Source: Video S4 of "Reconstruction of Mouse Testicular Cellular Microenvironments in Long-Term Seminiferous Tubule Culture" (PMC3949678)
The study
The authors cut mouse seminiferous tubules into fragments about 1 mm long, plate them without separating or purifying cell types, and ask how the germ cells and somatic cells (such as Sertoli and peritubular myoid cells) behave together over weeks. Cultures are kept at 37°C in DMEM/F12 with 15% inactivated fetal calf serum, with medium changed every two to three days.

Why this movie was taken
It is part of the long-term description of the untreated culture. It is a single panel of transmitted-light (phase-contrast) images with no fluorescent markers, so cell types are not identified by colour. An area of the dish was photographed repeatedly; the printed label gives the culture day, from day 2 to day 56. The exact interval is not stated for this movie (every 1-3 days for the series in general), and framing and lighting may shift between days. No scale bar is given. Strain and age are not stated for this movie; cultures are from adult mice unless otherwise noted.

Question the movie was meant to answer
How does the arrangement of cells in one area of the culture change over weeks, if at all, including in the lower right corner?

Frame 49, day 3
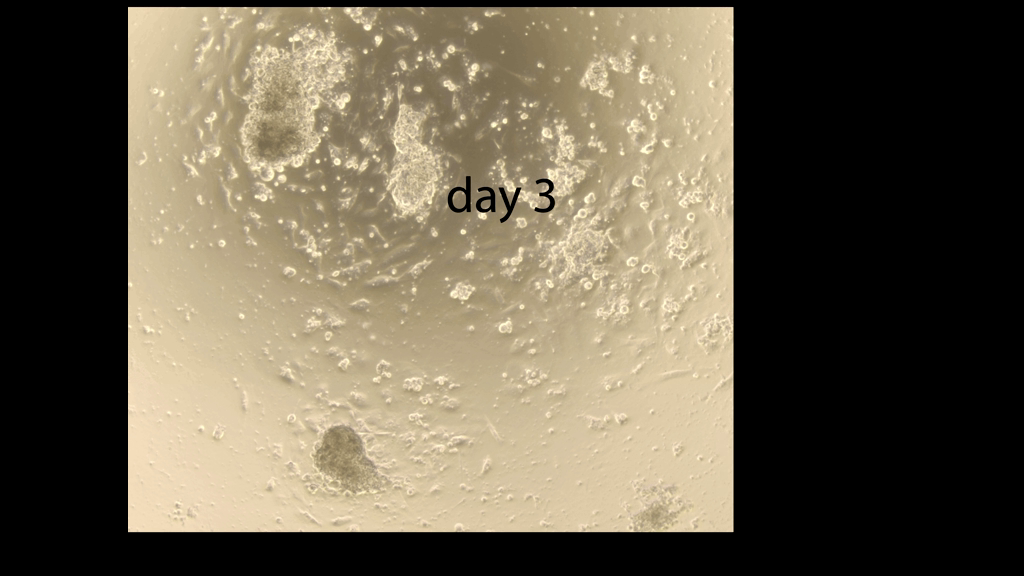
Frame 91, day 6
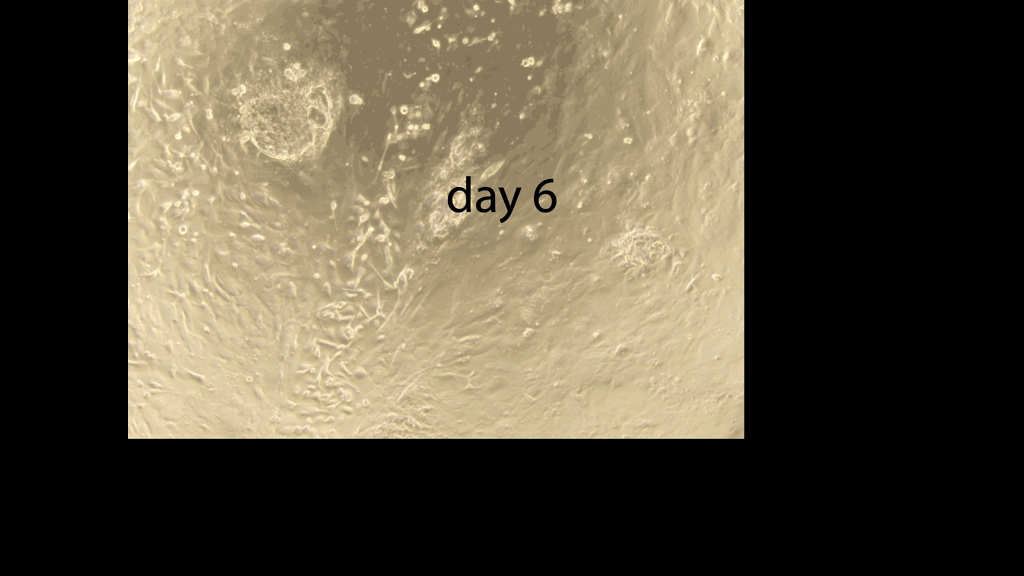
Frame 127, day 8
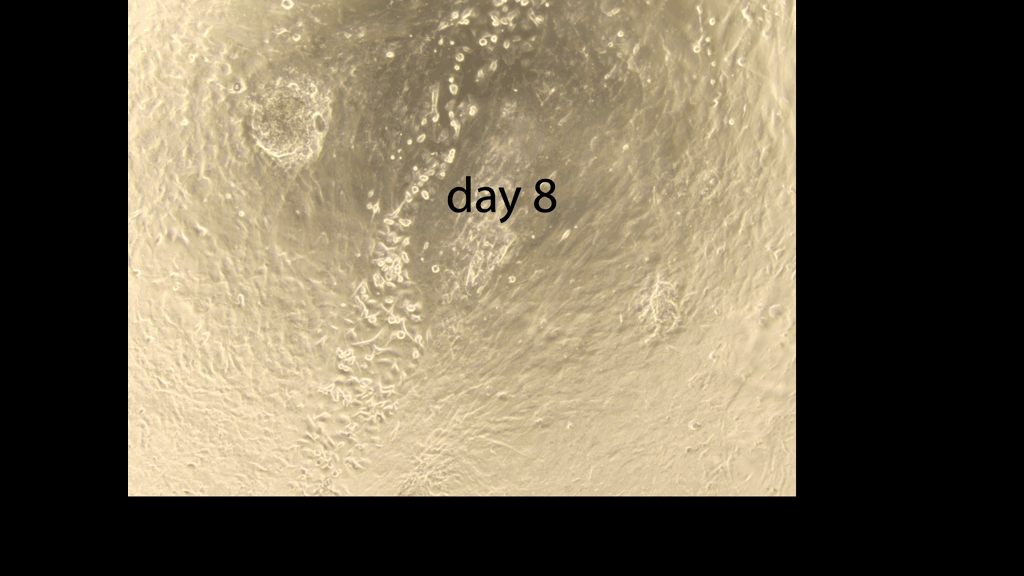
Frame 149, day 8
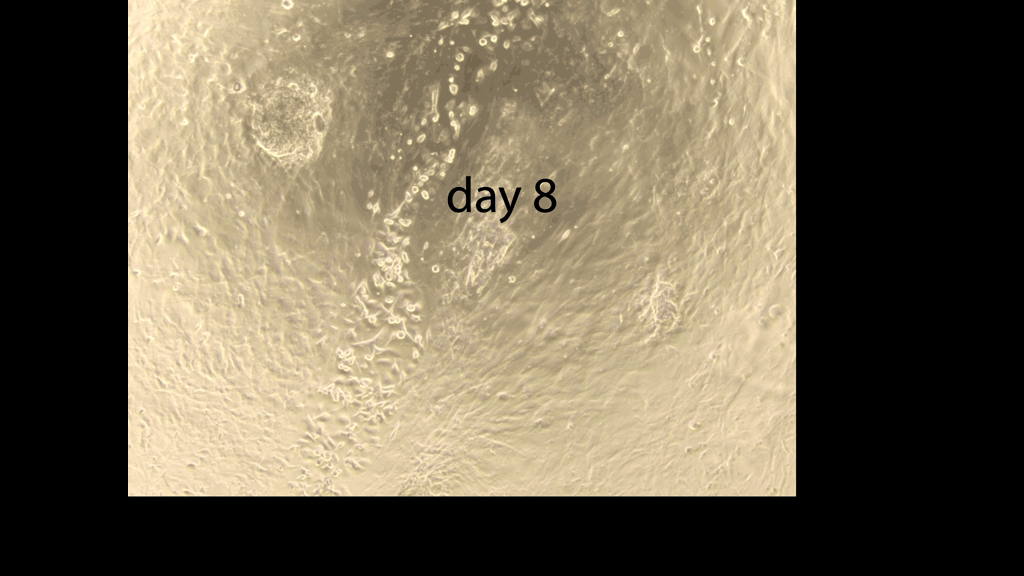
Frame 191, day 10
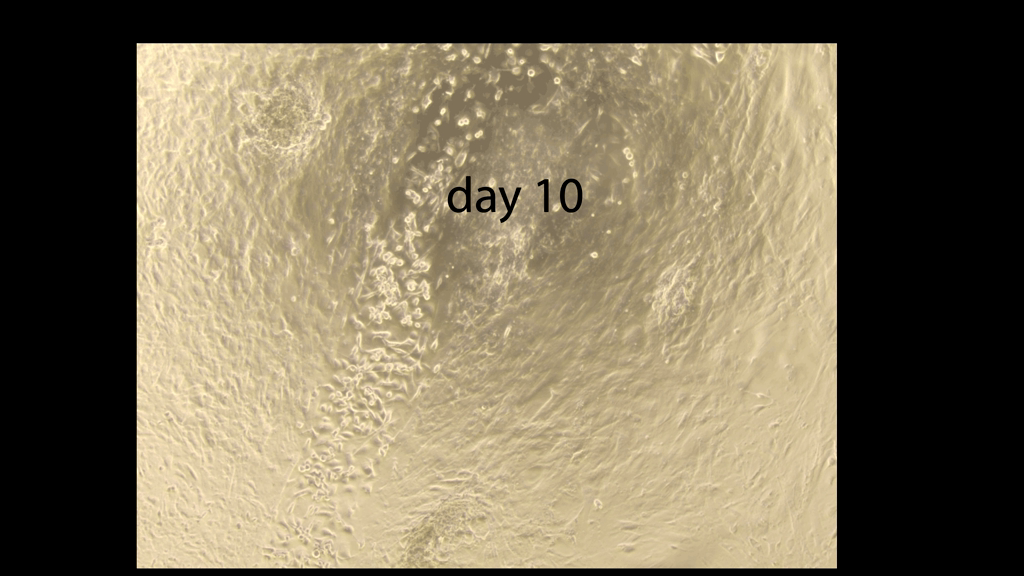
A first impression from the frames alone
The rounded body moves away from two landmarks across the stripe days before the seam opens. Seen, by rough position on contact sheets where magnification looks constant: the separation of the rounded body from the stellate cluster and from the oval remnant increases by roughly a quarter from day 4 to day 10. The cluster-to-remnant distance stays nearly unchanged. The extra separation is mostly perpendicular to the stripe, and the body-to-stripe distance increases while stripe-to-cluster distance changes little. Inference: the sheet behaves as two tissue blocks that pull or grow apart across the stripe, so the day 11 retraction ends a slow separation instead of being a sudden tear. The notes describe the seam only at day 11.

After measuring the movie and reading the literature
Tubule fragment drifts from neighbours in testis culture
In one dish area, a rounded mouse testis tubule fragment moved farther from three of three neighbouring landmarks between days 4 and 10, mostly by day 8, which looks more like ordinary fragment drift in a moving cell layer than a slow stretch leading to a tear on day 11.

What cannot be tested comes first. There is no dish-fixed mark, only one landmark on the fragment's side, and no force data, so which side moves, whether the left is a tissue block, and the cause stay open. Landmarks were placed by hand on one photograph per day in one field.

Within those limits, the fragment does end up farther from its neighbours. Between days 4 and 10 its distance to three of three landmarks grew: stellate cluster 324 to 430 px, oval remnant 359 to about 443 px, middle aggregate 144 to 255 px. All three distances among the landmarks stayed flat. Together the landmarks fit a scale of 0.99 and a rotation below 3 degrees, so zoom and rotation do not explain it. The growth survives doubled placement error, and measuring from the fragment's left or right edge, so shape change alone does not explain it. Nearly all the shift lies across the refractile stripe. That the stripe keeps its distance to the cluster is only roughly true.

The proposed slow separation ending on day 11 is less well supported. About half of the gain is present by day 6 and 90% by day 8. From day 8 to 9 nothing moves measurably, and the change from day 8 to 11 is within error. On day 7 the stripe is already a cell-poor gap with rounded cells and smooth margins. On day 11 the left sheet edge draws back and widens it.

Other movies give mixed support. Separation also grows in S3 (125 to 193 px, days 7-14, after shrinking from day 3 to 4) and in S7 (281 to 351 and 258 to 343 px), without a continuous band of refractile cells between, though S7 has scattered rounded cells. S1 was flat on its testable days, 3-6. S7's two landmarks did not keep their spacing, so a rigid block is not general, and its scale is only partly checked.

I favour ordinary drift of a compacting fragment in a spreading layer, at about 60%. Contraction is inferred: the source paper describes a network that tears and regrows and takes it as contractile, and shows actin-positive cells at the front of a tightening network. No opened figure or passage measures fragment separation. Tension-driven sheet displacement is known in keratinocytes (PMC9371707). What is left as new is one measured case of known behaviour and its early timing.

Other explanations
1. Two tissue blocks slowly pulled apart across the stripe, ending in the day 11 retraction (about 20%). For: shift nearly pure across the stripe; right-hand landmarks keep spacing; left sheet edge drawn back on day 11. Against: left 'block' is the fragment alone (n = 1); separation slows, is nil d8-9, and d8-11 change is within error; drift occurs in S3 and S7 without a band.
2. Apparent shift from fragment changing shape (about 8%). For: the fragment was lobed and reshaped d3-4, and day 4 is the baseline. Against: left-edge and right-edge measurements both grow, to both cluster and remnant; d3 and d4 body-cluster agree (331, 324).
3. Cell growth or insertion in the gap pushing the sides apart (about 7%). For: many rounded cells there. Against: bare space between them. Not tested.
4. Scratch or other line in the dish setting where the gap forms (about 5%, and could combine with any of the above). For: similar tilted bands in S1. Does not by itself move landmarks.
5. Zoom, rotation or alignment artefact: not supported; scale 0.989+/-0.036, constant image height.

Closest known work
Nearest, opened: PMC3949678 (source): same culture; tearing and regrowing network, contractile cells inferred, clusters attracting cells. What is left as new: measured separation of one fragment from three landmarks and its timing before the day 11 retraction.
PMC9371707 (opened, passages): confluent keratinocyte sheets displace on a large scale after a burst of actomyosin tension. Same: coordinated sheet displacement. Differs: epithelial, hours, serum-triggered, forces measured.
PMC11285874 (opened, passages): aggregates spread a monolayer that retracts at an adhesive boundary. Same: spreading and retraction around an aggregate. Differs: micropatterned, no drift between aggregates.
PMC3610873 (abstract only): rat testicular cells forming cords on nanostructures. PMC11078555 (abstract only): contractility of spheroids and explants. Six searches found no measured separation of seminiferous fragments; absence from these searches is not proof.

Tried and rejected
Dark shading as a dish-fixed frame: its fitted centre stays 298-359 px from the image's right edge and a dark spot recurs in Figure 8 tiles, so largely optical. Patch correlation for a strain map: median best correlation 0.22-0.24, few unambiguous patches, some inconsistent; only d8-9 usable; identical-image control 1.0. Automatic body centroid: captured by neighbours and edges. Stripe width from refractile spots: 29-216 px, no usable trend, label overlaps. Micrometre conversion: no scale bar, not attempted. General rigid block: rejected by S7. My earlier phrase that S7 has no stripe is narrowed: scattered rounded cells are present there, but no continuous band.

